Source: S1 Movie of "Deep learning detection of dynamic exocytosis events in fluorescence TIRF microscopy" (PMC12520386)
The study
The authors adapt a neural network to find exocytosis events (fusion of an intracellular vesicle with the plasma membrane) in live-cell movies, and compare it with existing detection methods and with manual annotation by an expert.

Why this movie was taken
It is a representative example of the recordings used. One human RPE-1 cell (hTERT-immortalised retinal pigment epithelial line) is transfected with VAMP7-pHluorin, used to follow lysosomal exocytosis. pHluorin (green) is pH-sensitive: quenched in acidic vesicles, fluorescent at neutral pH. No drug is mentioned for this movie. TIRF microscopy images only a thin layer at the bottom of the cell, next to the glass. Single panel, 100x objective. White squares are added by the authors to point at places of interest. The printed clock (minute:second) runs from 00:00 to 01:00 over 130 frames, so about 0.5 s per frame. Scale bar 10 µm.

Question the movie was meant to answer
How does the VAMP7-pHluorin signal at the base of the cell behave over time, and where and when does it change?

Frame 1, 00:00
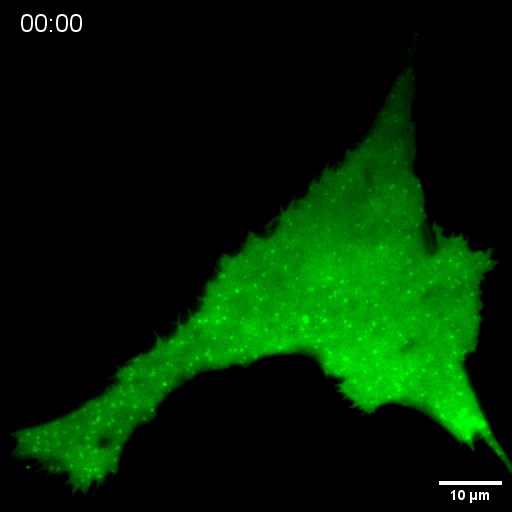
This RPE-1 cell carries VAMP7, a SNARE protein of late endosomes and lysosomes. VAMP7 on the vesicle pairs with SNAREs in the plasma membrane and drives the two membranes to fuse. The pHluorin tag faces the vesicle lumen, so acid keeps it dark until a fusion pore opens and protons escape. Exocytosis should then appear as a sudden local flash, fading as VAMP7 spreads into the plasma membrane, or as the vesicle reseals and reacidifies. The movie asks where and when such flashes occur over one minute without reported stimulation.

The cell already holds a large neutral-pH pool of VAMP7: the diffuse signal fills the whole basal membrane out to its spiky margins and thin extensions, consistent with earlier exocytosis and overexpression. The smooth concave edges between pointed ends suggest a well-spread cell under tension between adhesions. Hundreds of small puncta stud the membrane, including the far end of the long arm, and one larger, brighter spot lies near the central concave edge. The puncta could be surface VAMP7 clustered in clathrin-coated sites for retrieval, or weakly acidic endosomes near the membrane. The larger spot might be a recent fusion, but one frame cannot separate a flash from a stable cluster. Acidic lysosomes waiting nearby would be largely invisible.

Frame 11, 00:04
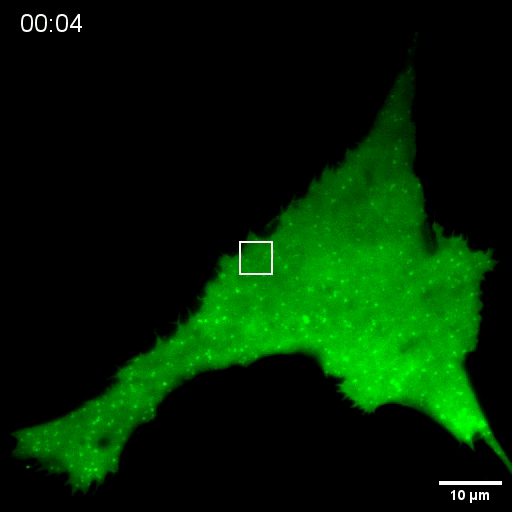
The cell keeps its basal pool of VAMP7 near steady state in these four seconds, but already shows a first candidate exocytosis, in the long arm. A compact VAMP7 spot appears at 00:02 on membrane that carried only diffuse signal, stays bright for about a second while its surround brightens, and has lost most of its contrast by 00:04. An acidic lysosome opening a pore, followed by VAMP7 spreading into the plasma membrane, would produce this order.

The larger bright spot near the concave edge keeps its place and brightness, which argues against a fresh fusion. It is more likely a stable VAMP7 cluster or a neutral compartment held near the membrane, though a fused vesicle that stays open cannot be excluded.

About nine in ten of the small puncta also stay put, which fits surface VAMP7 held in clathrin-coated pits, which live about a minute in other cells (PMC2731173), better than freely moving endosomes. The margins and thin extensions hold their shape.

The authors now mark a patch beside the spiky margin, where the membrane still carries only diffuse signal and faint puncta. An acidic lysosome docked there would still be dark, so its arrival would go unseen.

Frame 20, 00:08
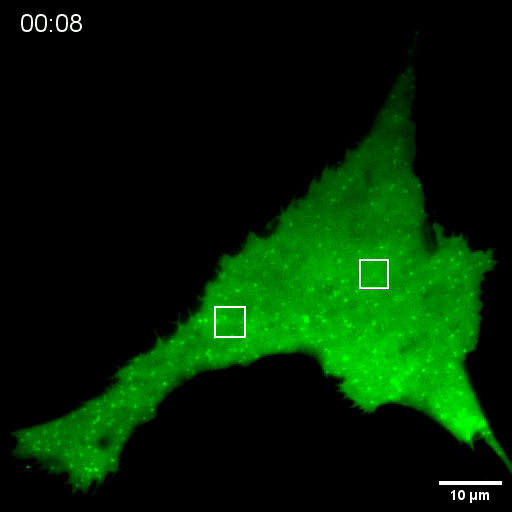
The cell now shows at least four candidate VAMP7 exocytoses, as two pairs. At 00:05 a compact spot appears in the marked patch by the spiky margin while another flashes near the opposite side of the cell; at 00:08 one appears in the marked interior patch and another about five micrometres away, toward the edge opposite the arm. Each rises within one frame on membrane that held only diffuse signal, with no bright vesicle approaching. A dark, acidic lysosome opening a fusion pore would produce this: protons escape and pHluorin brightens.

The spot by the spiky margin is as strong as the interior flash, so it is no mere flicker; it fades over one to two seconds. The marked interior spot loses more than half its contrast in about half a second. In both, the surrounding membrane brightens as the core dims. That widening favours VAMP7 spreading into the plasma membrane over reacidification, which would dim the spot without widening it, although a small change in vesicle height could also blur it.

A third marked patch, where the long arm meets the cell body, shows no clear flash yet. The larger bright spot persists throughout, and the cell outline barely changes, so these are local membrane events.

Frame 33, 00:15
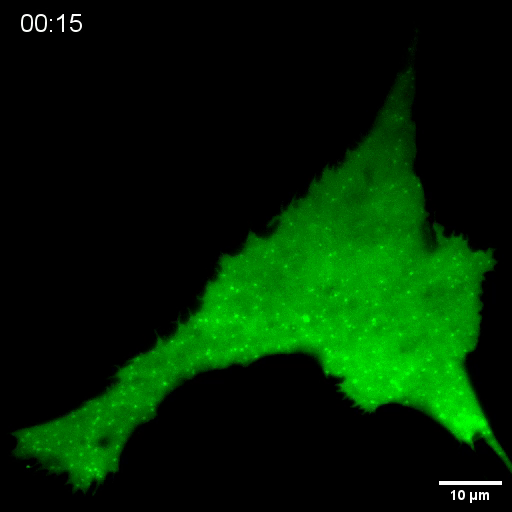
The cell now fuses several vesicles in succession, and the marked patch where the long arm joins the cell body is only one of the sites. A compact VAMP7 spot stands out there at 00:09, brightens to a peak at 00:10, has mostly faded by 00:12 and is barely distinct by 00:13; its surround brightens for about a second and then falls too. A lysosome opening a pore and then losing VAMP7 into the membrane would do this. The gradual rise and slower loss suggest a narrower pore or delayed escape, which sampling at this rate cannot settle.

Unmarked flashes follow in the interior near the larger spot at 00:10, at the base of the arm at 00:11, and at two interior sites at 00:14, most falling by half within about half a second to a second. At 00:15 another appears at the arm junction, about a micrometre from the marked site, so that patch has now produced two candidates.

One spot near the spiky margin behaves differently: it switches on at 00:12 and still holds about three quarters of its peak at 00:15. Its VAMP7 is probably retained, in a vesicle whose pore stays open or in a cluster at the site, though a vesicle arriving already bright could look similar.

Candidate fusions are therefore frequent, yet each adds little to the large surface pool.

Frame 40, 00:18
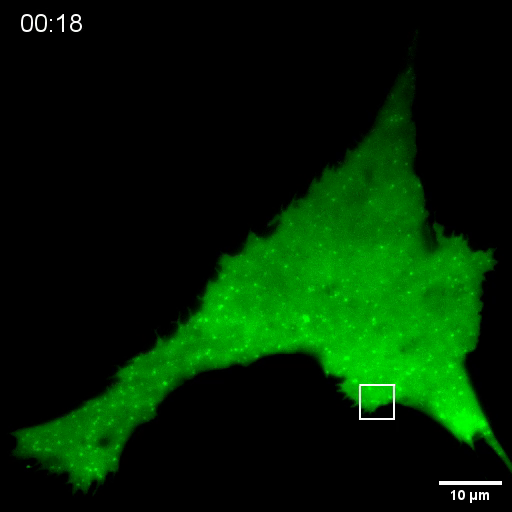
The cell now releases at its periphery too, in the toothed lobe beside the central concave edge, with one of the strongest candidate VAMP7 exocytoses so far. The membrane there carries only diffuse signal through 00:16 until a bright, already spread VAMP7 spot appears; it has lost about half its contrast by 00:17 and is only a faint trace by 00:18. An acidic lysosome opening a pore to the medium would produce this abrupt brightening in place, with no visible approach of an already bright vesicle. The brightened surround fades more slowly than the core, so VAMP7 probably dispersed into the plasma membrane. The lobe's teeth barely move, so edge motion does not explain the flash.

Unmarked flashes accompany it: two behind the spiky margin at 00:17, one of them close to the site that flashed at 00:05, and another near that margin toward the arm at 00:18, still bright as the interval ends. The narrow upper extension also brightens at one site from 00:17.

Candidate fusions now include interior, edge, arm and narrow extension, so there is no single release site. The larger stable spot persists.

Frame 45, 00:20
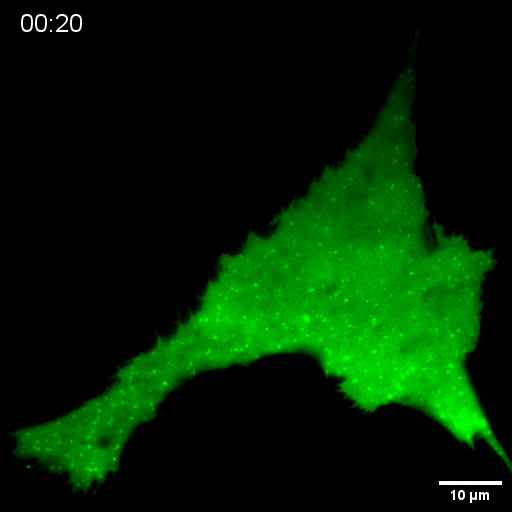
The cell keeps fusing vesicles through these two seconds. Three VAMP7 spots appear at 00:19, in the interior behind the concave edge, in the long arm and, briefly, near the base of the upper extension. At 00:20 a clearer one appears beside the concave edge and has lost half its contrast within half a second as its surround brightens, again fitting a lysosome that opens and lets VAMP7 spread.

The toothed lobe begins a second brightening at 00:20, about two micrometres from the flash at 00:16. It rises less sharply and could be another fusion or a cluster forming beside the first site. The first site itself keeps only a weak fading trace, so its VAMP7 left no lasting cluster there.

The spot near the spiky margin, toward the arm, fades by 00:20. It was not a long-standing punctum being retrieved: it had appeared only at 00:18, so its rise and loss within two seconds make it another candidate fusion.

The larger spot near the concave edge and most small puncta hold their places, so the bulk of the visible VAMP7 remains stable while detectable fusions go on without reported stimulation. Acidic lysosomes docked between them would remain dark.

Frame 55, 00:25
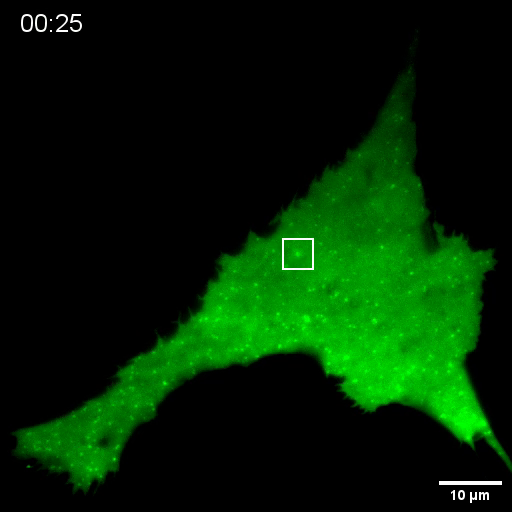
The cell now shows a particularly clear VAMP7 exocytosis candidate, in the interior basal membrane a few micrometres behind the long spiky margin. This patch holds only diffuse signal through 00:23. A compact VAMP7 spot appears by 00:24, with no bright vesicle seen approaching, as expected if an acidic lysosome already near the membrane opened a pore and lost its protons.

By 00:25 the core is dimming while the surround stays bright, giving a broad halo. This widening supports VAMP7 moving from the vesicle into the plasma membrane: lateral diffusion could spread a membrane protein about a micrometre in this time, whereas reacidification alone would dim the spot without widening it. A slight change in vesicle height could also blur it, so this remains probable rather than proven. The persisting core suggests that release is incomplete.

Unmarked flashes precede and accompany it. One appears toward the edge opposite the arm at 00:22, one close to the toothed lobe at 00:23, and an equally strong one at the concave edge at 00:24, which halves within about half a second beneath a lingering halo. Release therefore occurs at centre and edge within a couple of seconds.

The larger stable spot and most puncta remain in place.

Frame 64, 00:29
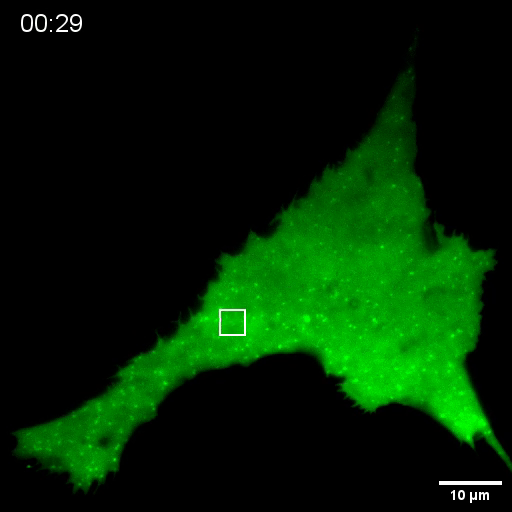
The cell completes the exocytosis behind the spiky margin: its core is fading at 00:26 and is no longer distinct by 00:27, while a weak, broad brightening lingers around it slightly longer. Together with the earlier halo, this fits dispersal of VAMP7 into the plasma membrane better than a vesicle staying open, though closure and reacidification could have removed the last of the core.

Other sites take over at once. VAMP7 spots appear in the toothed lobe, at the arm junction and at the base of the arm at 00:26, between the arm junction and the larger spot at 00:27, near the edge opposite the arm at 00:28 and within the arm at 00:29. Most fade within one to two seconds, as brief fusions would; the one at the base of the arm fades more slowly. The patch the authors now mark near the arm junction still carries only diffuse VAMP7, so any lysosome docked there is dark.

In the central basal membrane, a small dim ring with a slightly brighter middle becomes clearer from 00:27 onward, where the membrane was already slightly dim. The membrane there is probably lifting slightly from the glass, perhaps over a bulky structure or an inward fold; this is not a fusion signal. The larger stable spot persists.

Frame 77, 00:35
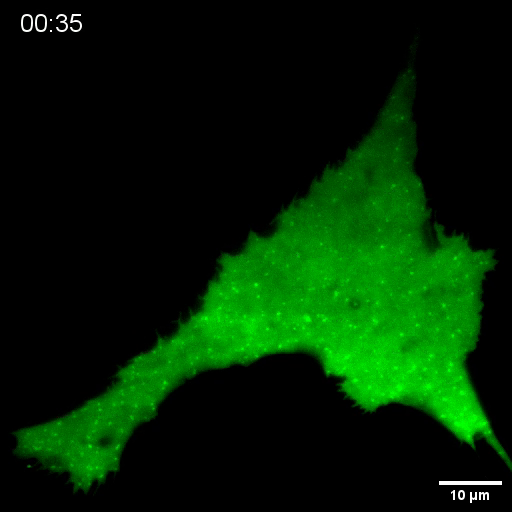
The cell now shows a candidate VAMP7 exocytosis in the marked patch near the arm junction that held only diffuse signal at 00:29. A spot appears there at 00:30, is brightest at 00:31, and has lost at least half its contrast by 00:32. An acidic lysosome close to the membrane probably opened a pore and lost its protons. The site lies within half a micrometre of the flash at 00:09, so with the neighbouring one at 00:15 this patch has probably been used repeatedly.

Two unmarked spots switch on at 00:31. The one in the interior behind the spiky margin fades within two seconds. The one toward the edge opposite the arm stays compact and bright to 00:35, so its VAMP7 is held in place, perhaps in a vesicle whose pore stays open or in a new cluster. A burst follows at 00:34, with spots near the toothed lobe, in the arm, beside the concave edge and at the base of the tapering corner, and another in the lobe at 00:35.

The central dim ring sharpens around its brighter middle, and its dim zone is deepest around 00:33 to 00:35. That geometry supports membrane lifted from the glass around a small closer-contact point, although a structure excluding VAMP7 could look similar. The larger stable spot remains, and the cell outline is nearly unchanged.

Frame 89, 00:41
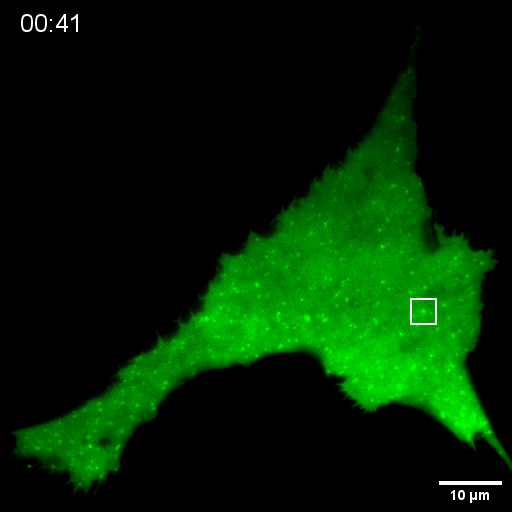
The cell continues to release VAMP7 at scattered sites, ending with the marked patch between the fading ring and the edge opposite the long arm. That patch holds only diffuse signal and faint puncta through 00:40, then a VAMP7 spot with a soft surround stands out by 00:41. No bright vesicle is seen approaching, so an acidic lysosome already near the membrane probably opened a pore and lost its protons. The soft surround hints that VAMP7 is already spreading, but the later decay is needed to test this.

Three unmarked spots come first. One near the base of the upper extension switches on at 00:38, stays bright for about a second and then fades over another two, so its VAMP7 leaves more slowly than at most sites. A brief one appears below the ring, toward the toothed lobe, at 00:39, and another toward the upper extension at 00:40.

The central dim ring is still distinct at 00:37, weakens from 00:38 and is almost gone by 00:41, leaving a faint dimness like that before it formed. It is a transient structure of roughly 15 seconds: the lifted membrane has probably settled back toward the glass, or an object beneath or above it has moved away. The larger stable spot persists.

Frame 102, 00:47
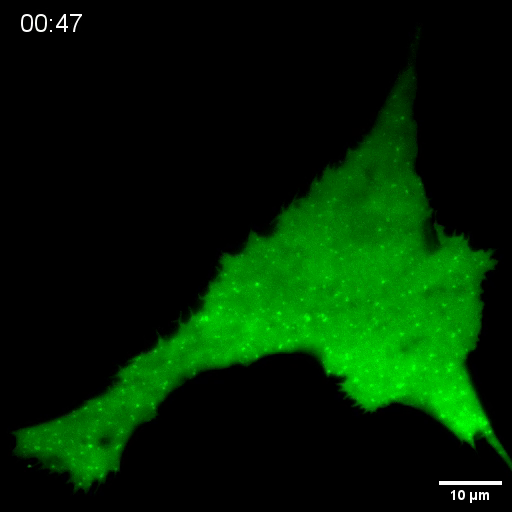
The cell finishes the exocytosis toward the edge opposite the arm and starts others straight away. The VAMP7 spot that stood out at 00:41 has lost most of its contrast by 00:42 and leaves no distinct cluster at 00:43, while its soft surround fades more slowly. Loss within about a second fits VAMP7 spreading into the plasma membrane better than slow reacidification, although the vesicle could have left the TIRF layer.

At 00:43 a strong unmarked flash appears where the cell tapers toward its thin tail. Its compact spot turns within half a second into a broad bright patch, and the core then fades over two to three seconds. This is one of the clearest spreading patterns so far and makes simple reacidification unlikely there. Another spot appears at the base of the arm at 00:43 and one more toward the edge opposite the arm at 00:44. Release then seems to slacken, with only a weak brightening near the upper extension around 00:47.

Two irregular dim patches in the half of the cell opposite the long arm stay about as dim as before, so the membrane there is probably held slightly off the glass throughout, or a bulky structure excludes VAMP7. The larger spot near the concave edge persists.

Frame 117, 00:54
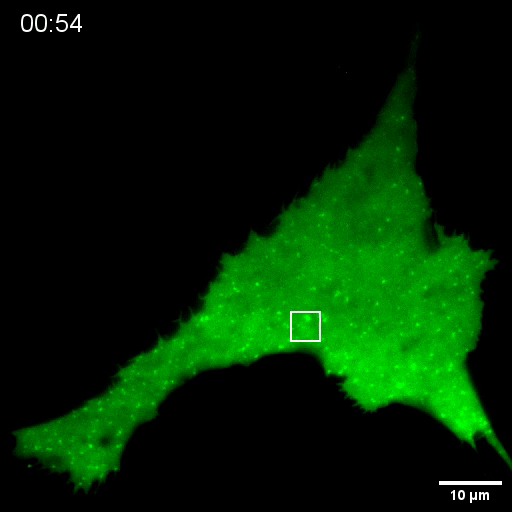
The cell now releases VAMP7 in the arm, the interior and the lobe within seven seconds. In the marked patch of the long arm, just short of the cell body, a compact spot appears at 00:49 on diffuse membrane, keeps nearly the same brightness through 00:50, then falls by half at 00:51 and is almost gone by 00:53. That plateau before the fall suggests the vesicle stayed open with its VAMP7 held for about a second before letting it spread, reclosing or leaving. The second marked spot appears at 00:53 near the central concave edge, about a micrometre from the large stable cluster, and by 00:54 only a faint blur remains, as expected of faster escape.

Unmarked flashes add to these. One at the base of the arm at 00:47 repeats the site that flashed at 00:43, the toothed lobe flashes at 00:52, and the tapering side next to it follows at 00:54 with a broad halo. A spot near the upper extension at 00:53 stays compact and fades more slowly. Release therefore recurs in some neighbourhoods as well as scattering across the cell.

The large cluster is present before the neighbouring flash and keeps its brightness afterwards, so it is not that fusion's product, and most of the surface pool remains steady.

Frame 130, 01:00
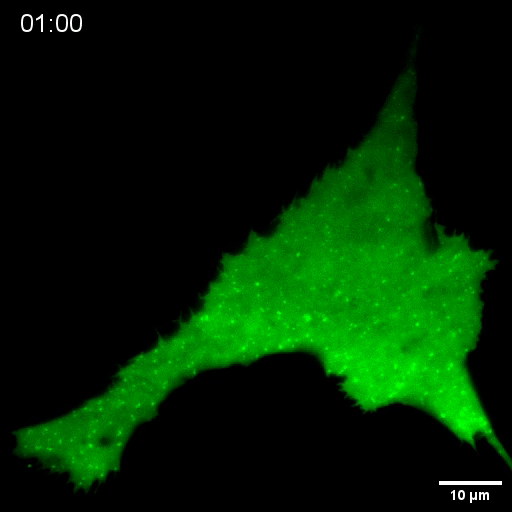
The cell ends the minute still releasing VAMP7, though with fewer clear flashes than in the seconds before. The faint blur beside the concave edge is gone by 00:55 and no flash recurs there, so its VAMP7 probably dispersed into the plasma membrane, though the vesicle could also have left the TIRF layer. Brief spots appear near the toothed lobe and behind the spiky margin at 00:55, near the base of the upper extension at 00:59 and, brighter, toward the edge opposite the arm at 01:00; the first lasts a single frame and is weak evidence on its own.

The large VAMP7 cluster near the concave edge stays compact and bright to 01:00, which fits a stable surface cluster or a neutral compartment. The small puncta are less permanent: only about a third of those present at the start are still in place, although their total number has hardly changed. New ones have replaced those lost, as expected if surface VAMP7 is continually gathered and retrieved in clathrin-coated pits, a route shown for VAMP7 in other cells (PMC2648964).

Over the minute, this cell has given some sixty candidate fusions, about one per second, across interior, edges, lobe and arm. Each adds too little VAMP7 to change the large surface pool visibly, and retrieval probably balances them.

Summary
VAMP7 brings late endosomes and lysosomes to fusion with the plasma membrane. Its lumenal pHluorin is dark in acid, so an opening pore should give a sudden flash that fades as VAMP7 spreads, or as the vesicle reseals and reacidifies. This RPE-1 cell starts with a large neutral-pH VAMP7 pool across its basal membrane, plus about 300 puncta, and keeps both at a steady level.

On that background the cell gives some sixty candidate fusions in the minute, about one per second. The authors' squares mark nine of them:

- near the spiky margin at 00:05 and 00:24
- in the interior at 00:08 and, toward the edge opposite the arm, at 00:41
- near the arm junction at 00:09 and 00:30
- in the toothed lobe at 00:16
- in the long arm at 00:49
- near the concave edge at 00:53

Many unmarked ones look the same, for example at the concave edge at 00:24 and beside the thin tail at 00:43. Most fade within one to three seconds. Their spots typically widen, from about 0.3 to 0.9 µm (Gaussian sigma) in 1.5 seconds, while the total added signal is roughly kept; this points to VAMP7 spreading in the membrane. The cell outline barely moves.

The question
The movie answers this well for place and time. The basal signal is steady overall, with brief local brightenings at interior, edges, lobe and arm. No gap between annotated events exceeds about three seconds, and the clearest sequences are 00:24–00:27 and 00:43–00:45. The count rests on the expert annotation of these same frames in the paper's second movie and on the abrupt rise and widening of the spots; weak or single-frame flashes keep it approximate. That second movie's clock runs about twice as slowly, one second per frame, so rates and durations could be off by a factor of two. Fusion sites lie close together, within 1.5–3 µm, about twice as often as random placement predicts, but one cell cannot establish stable hotspots. The movie does not prove that each flash is lysosomal.

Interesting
1. Candidate fusions differ in how they let VAMP7 go. Most widen and fade, with some starting to fall within half a second. A minority stay compact, such as the spots that switch on at 00:12 and 00:31 and remain for many seconds, and the arm event at 00:49 holds for about a second before falling. This could reflect full collapse versus a pore that stays narrow, or capture into a cluster. I am confident of the difference, not of its cause. Faster imaging with a lumenal cargo marker and medium-pH pulses could separate these modes.

2. The small puncta turn over while their number stays constant: about half of the starting ones are gone after some 40 seconds and two thirds after a minute. This fits clathrin-coated pits, which live about a minute in other cells (PMC2731173), retrieving VAMP7 as fusion delivers it (PMC2648964). The one large spot near the concave edge lasts the whole minute and could be a clathrin plaque, which lives for minutes (PMC2731173), or a neutral compartment. A clathrin marker and brief acidification of the medium would test both.

3. The central basal membrane shows a transient dim ring with a brighter middle, clearest around 00:27–00:37 and almost gone by 00:41. It may be membrane lifted around a small contact, or a zone excluding VAMP7. I am fairly sure it was transient, less sure what it was. A general membrane dye, actin and adhesion markers, and interference reflection imaging would test this.

